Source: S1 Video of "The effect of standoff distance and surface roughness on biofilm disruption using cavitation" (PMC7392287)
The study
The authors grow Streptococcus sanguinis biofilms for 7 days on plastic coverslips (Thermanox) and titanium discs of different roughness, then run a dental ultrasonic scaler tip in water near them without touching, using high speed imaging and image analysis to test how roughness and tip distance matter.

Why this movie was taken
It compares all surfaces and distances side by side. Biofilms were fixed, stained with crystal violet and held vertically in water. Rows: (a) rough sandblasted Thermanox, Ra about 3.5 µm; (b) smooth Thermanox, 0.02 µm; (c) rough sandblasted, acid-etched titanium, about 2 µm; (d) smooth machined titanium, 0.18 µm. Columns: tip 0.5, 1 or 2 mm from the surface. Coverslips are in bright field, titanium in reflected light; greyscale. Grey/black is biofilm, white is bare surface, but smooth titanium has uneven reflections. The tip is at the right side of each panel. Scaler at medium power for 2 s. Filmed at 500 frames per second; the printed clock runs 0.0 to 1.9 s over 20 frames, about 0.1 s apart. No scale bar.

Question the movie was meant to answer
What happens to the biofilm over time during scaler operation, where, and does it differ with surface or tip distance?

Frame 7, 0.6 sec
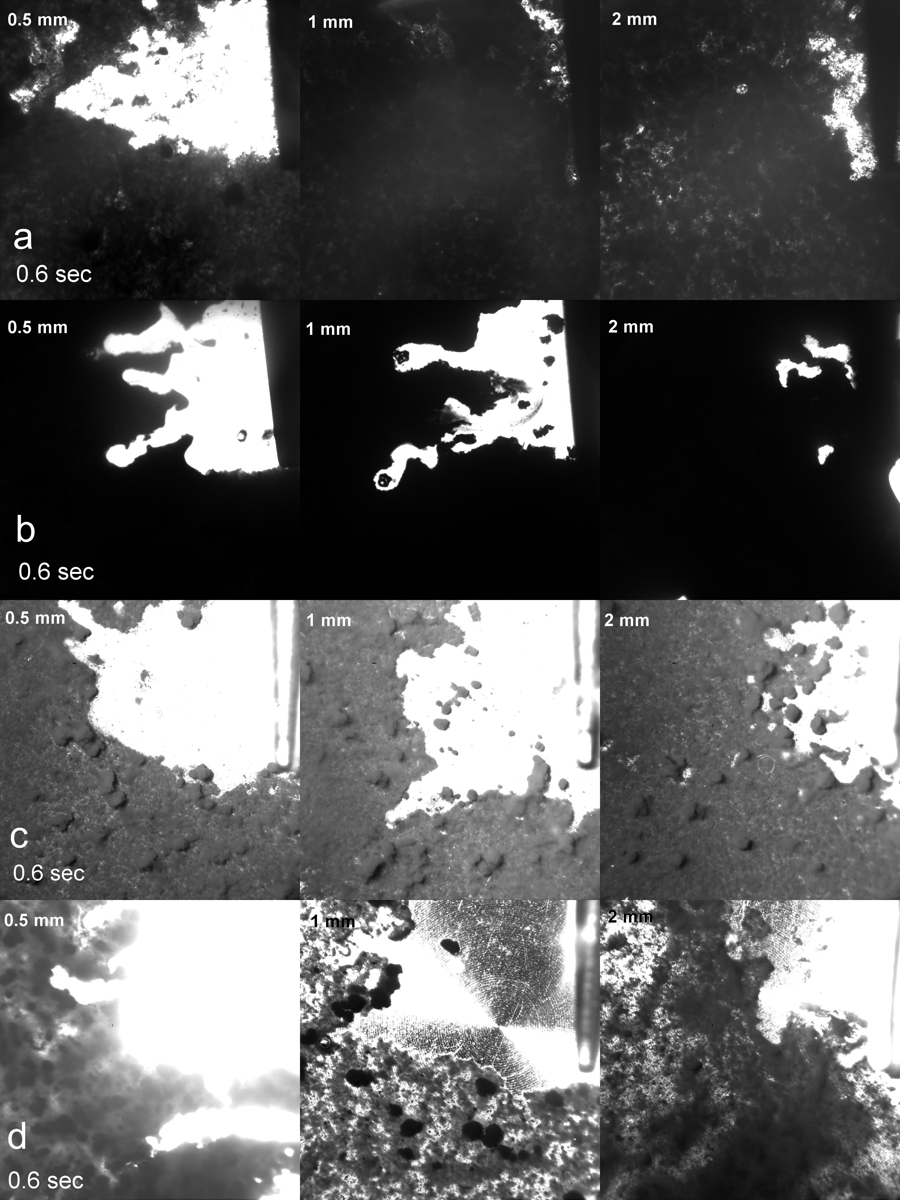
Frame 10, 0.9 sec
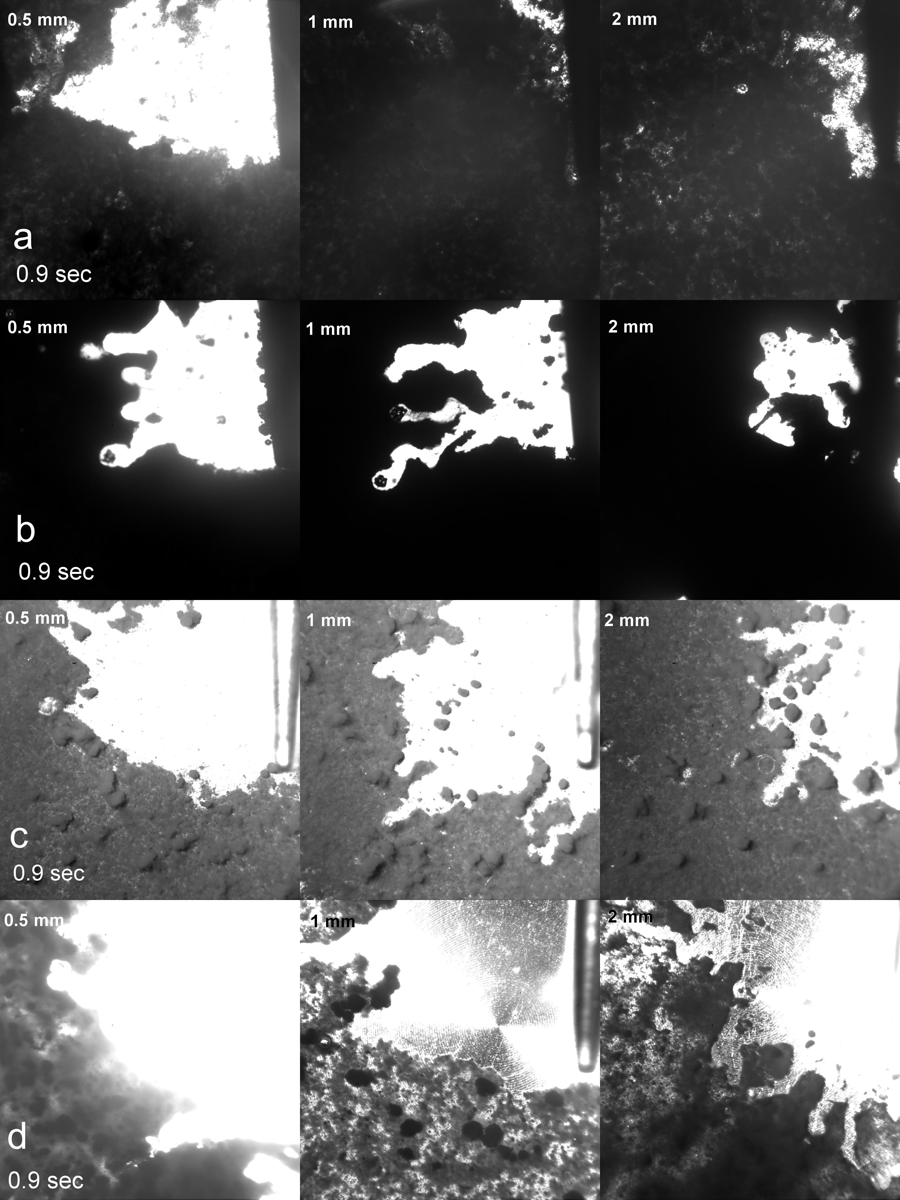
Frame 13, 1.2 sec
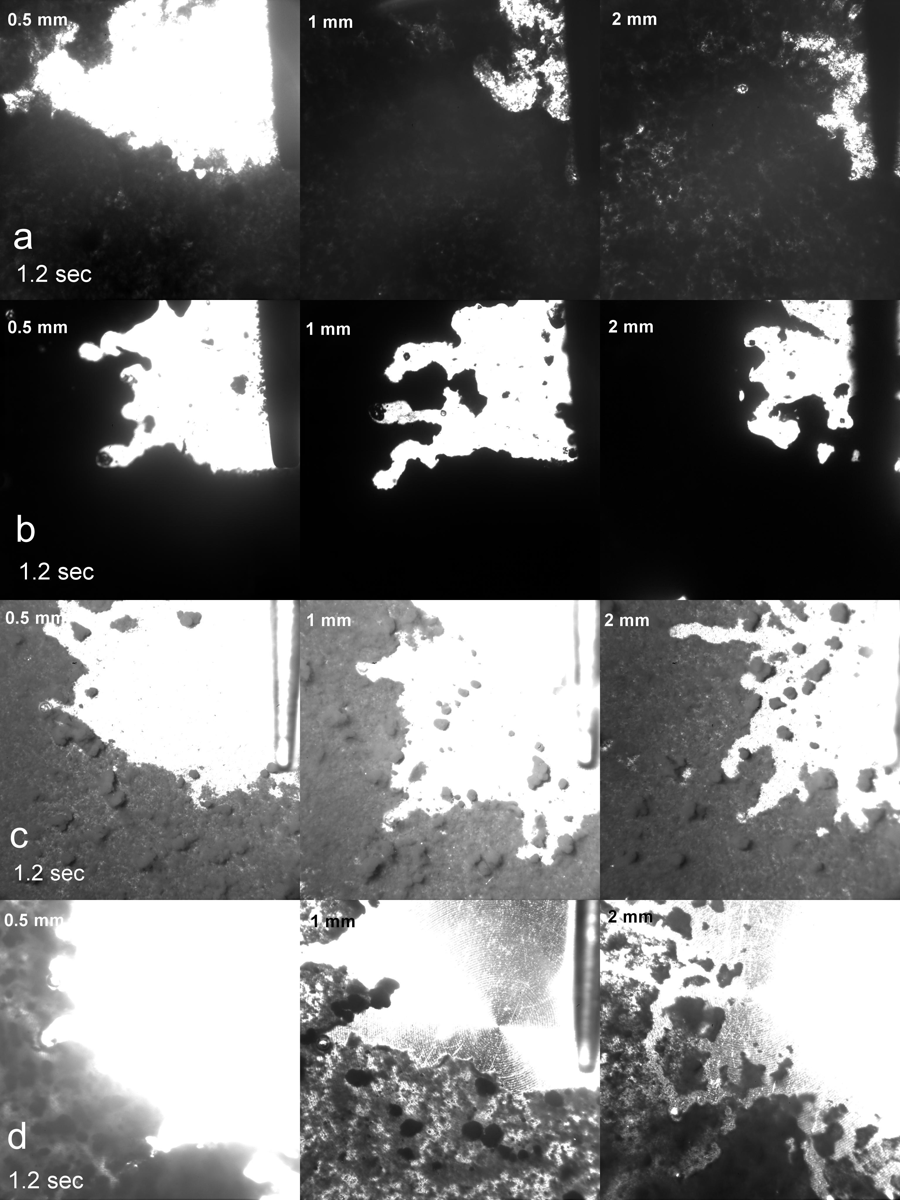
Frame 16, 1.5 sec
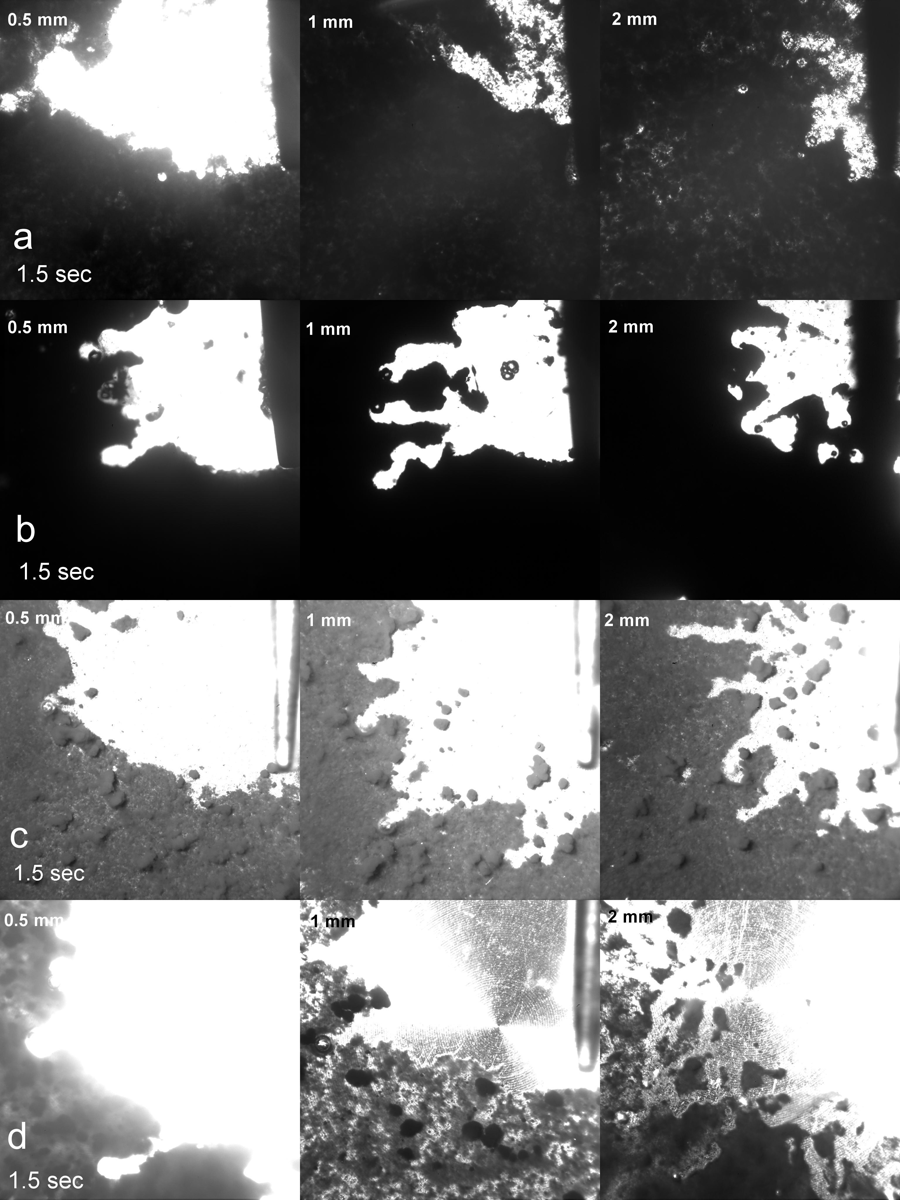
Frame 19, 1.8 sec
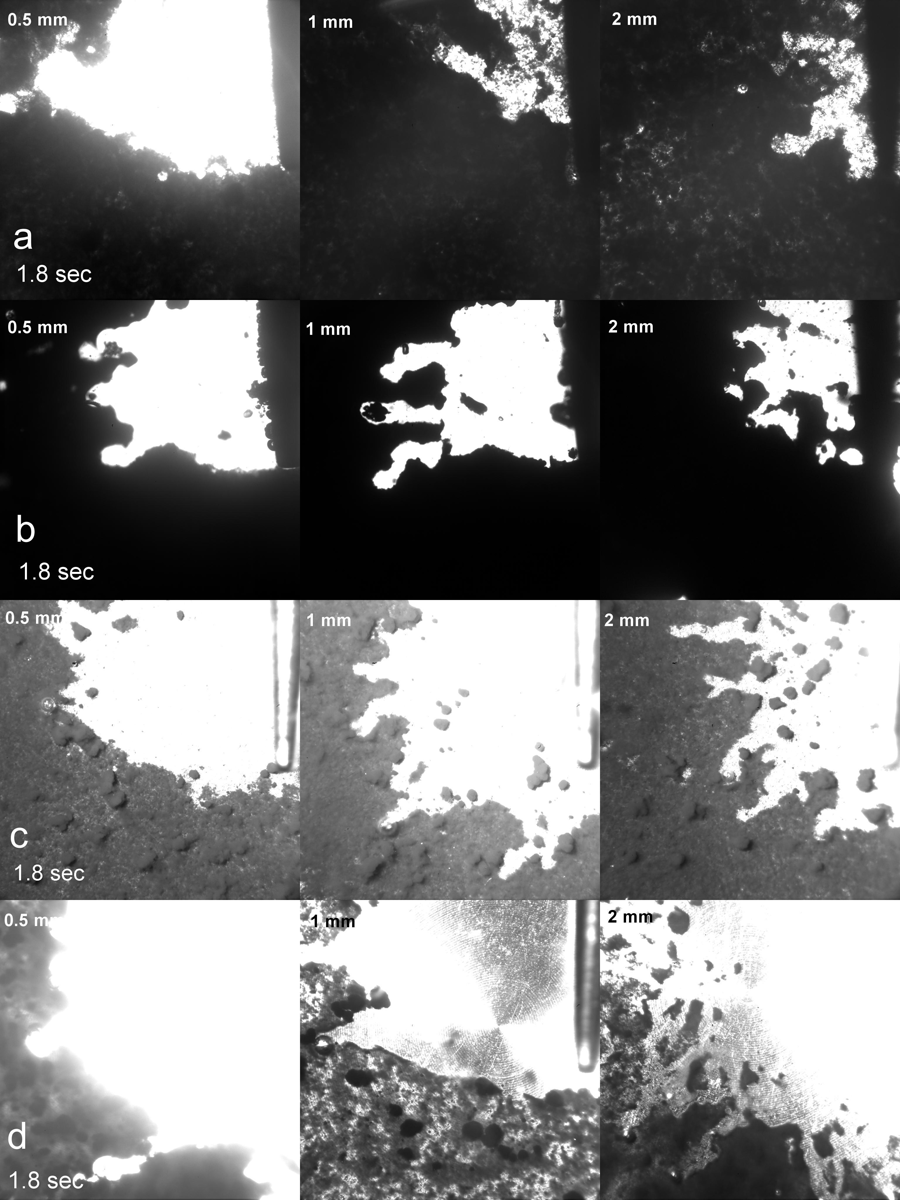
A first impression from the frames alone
Bubble clusters stay lodged in channel heads while the channels stop lengthening. Seen: the 1 mm lower channel carries a ring-like cluster in its rounded head from 0.5 to 1.0 s, yet the head hardly advances after about 0.6-0.7 s. Clusters recur in the upper and middle heads to 1.9 s with little net extension, and the 0.5 mm lower head behaves similarly. A bubble at the film edge is therefore not sufficient for continued removal, which weakens the simple reading that damage only needs a cluster there. Inference: the cluster may clear a pocket about its own working radius and then lose effective contact, be trapped and driven too weakly, become a gas bubble that pulsates without violent collapse, or meet tougher film.

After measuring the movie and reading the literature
Bubble clusters can sit in stalled cleaning channels
In two of four tracked cleaning channels on smooth plastic, a clump of bubbles was seen at the blind end in frames when the channel hardly grew, but the other two kept growing with bubbles present, one of them in jumps.

Two tests limit this result. The source frame rate needed to see whether a bubble cluster truly stays lodged is not available, and automatic scoring of clusters failed to confirm that growth follows cluster presence. The automatic detector is itself poor, so this leaves the link unconfirmed, not disproved.

On smooth plastic, a dental scaler cuts narrow channels in the biofilm, and ring-like bubble clusters sit at their blind ends. I tracked four heads. In two of four, a cluster is seen while growth is slight or absent. The clearest is the lower 1 mm head: a cluster in all seven sampled frames from 0.4 to 1.0 s, within about 4 px from 0.5 s, while new cleared area falls from 409 px to 24, 6, 8 and 9. The lower 0.5 mm head has three cluster frames with almost no gain, but three others with clear gain. The upper 1 mm head creeps. The middle 1 mm head speaks against the finding: it stalls, jumps, and stalls again, covering about 0.6 mm.

Across heads, 9 of 25 late cluster frames gained 10 px or less, against 21 of 25 without a cluster. A visible cluster is therefore not sufficient for measurable removal in each 0.1 s. By eye scoring, gains are larger with a cluster (p=0.018), so nothing here overturns cluster-driven cleaning.

Presence is bunched in three of four heads, which makes random brief visits less likely. Continuous lodging remains inference. The cause of arrest is untested: weaker drive, tougher film and gas-filled bubbles all remain. The small gap between cluster and wall (1-3 px) does not favour loss of contact. A hard distance limit is unlikely because the middle head restarts farther out.

A possible elastic recoil of the wall fits two of three measurable heads, but one does not fit and control edges move about as much in the 1 mm head. I rate it improbable.

The paper, read in full with all eight figures opened, reports the averaged plateau, channels and cleaning by oscillating surface bubbles, not the behaviour of single heads. The nearest other paper, PMC12648606, links moving clusters to streaks of removal. What is left is a modest complement: clusters can also be present when little is removed, counted in two of four heads in two panels, one sample each.

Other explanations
1. Separate visits, not lodging: 20% for the 1 mm lower head. For: 50 raw frames missing between samples; 0.5 mm lower cluster is absent at f7-8 and f14-19. Against: bunched presence in 3 of 4 heads and steady position.
2. Weaker drive far from the tip: 35% as contributor. For: heads end 2.9-3.6 mm from the tip edge, the paper says intensity falls rapidly. Against a hard limit: the middle head stalls at 3.0 mm and later reaches 3.6 mm; spots open farther out in the 0.5 mm panel.
3. Tougher film: 35% as contributor. For: irregular arrest points. Untestable: film is opaque.
4. Gassy, gently pulsating cluster: 25% as contributor. No amplitude or acoustic data.
5. Display artefact: below 5% for the stall. Saturation and backlight bloom shift edges 1-2 px with threshold, not the time course. Serious for the small wall movement.
Rivals 2-4 can act together.

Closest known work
Nearest opened besides the source: PMC12648606 (passages): microbubble clusters move over S. aureus biofilm, motion correlates with streaks of removal, and bubbles later gather at the field edge. Same: moving cluster, track of removal. Differs: 1.1 MHz, added bubbles; no cluster stalled in its own channel in the passages read. Left as new: only that a cluster can be seen at a channel head during slow or absent growth (2 of 4 heads) and that one head restarts.
PMC7392287 (source, opened in full): area plateau, channels, surface bubbles; no head-level analysis.
PMC9227517 (opened, passages): moving clusters give the most noticeable dispersion; no channels.
PMC5460265 (opened, passages): air bubble opens holes in P. aeruginosa film, final slow growth and pinning, matrix-rich areas resist; not cavitation.
PMC5038340 (opened, passages): 17-20 kHz bubble deforms gel; no biofilm.
PMC4775067 (opened, passages): scaler clusters migrate and merge; no biofilm.
PMC7605868, PMC11822036 (not opened, abstract openings only): bubble deforming a gel wall; self-propelled bubbles.

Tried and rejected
Withdrawn from my first version: that the opposite wall was fixed during recoil. That used f12-20 only; from f11 to f12, when recoil starts, control edges move up to 2.4 px. Weakened: the cluster-growth link, since automatic scoring gave p=0.43-0.96 and a flawed detector. Rejected: 'little net extension' for all heads; a hard distance limit. Apparent cluster diameter is not a pulsation measure (aliased phase); automated sizes in uncleared heads unused. A cluster hides cleared area until it leaves, so per-frame gains can be delayed, e.g. 108 px in the upper head at f10 just after the cluster left; next-frame gains tested. 0.5 mm upper edge discarded (printed label). No exact repeated frames. Literature searches cover open papers only.

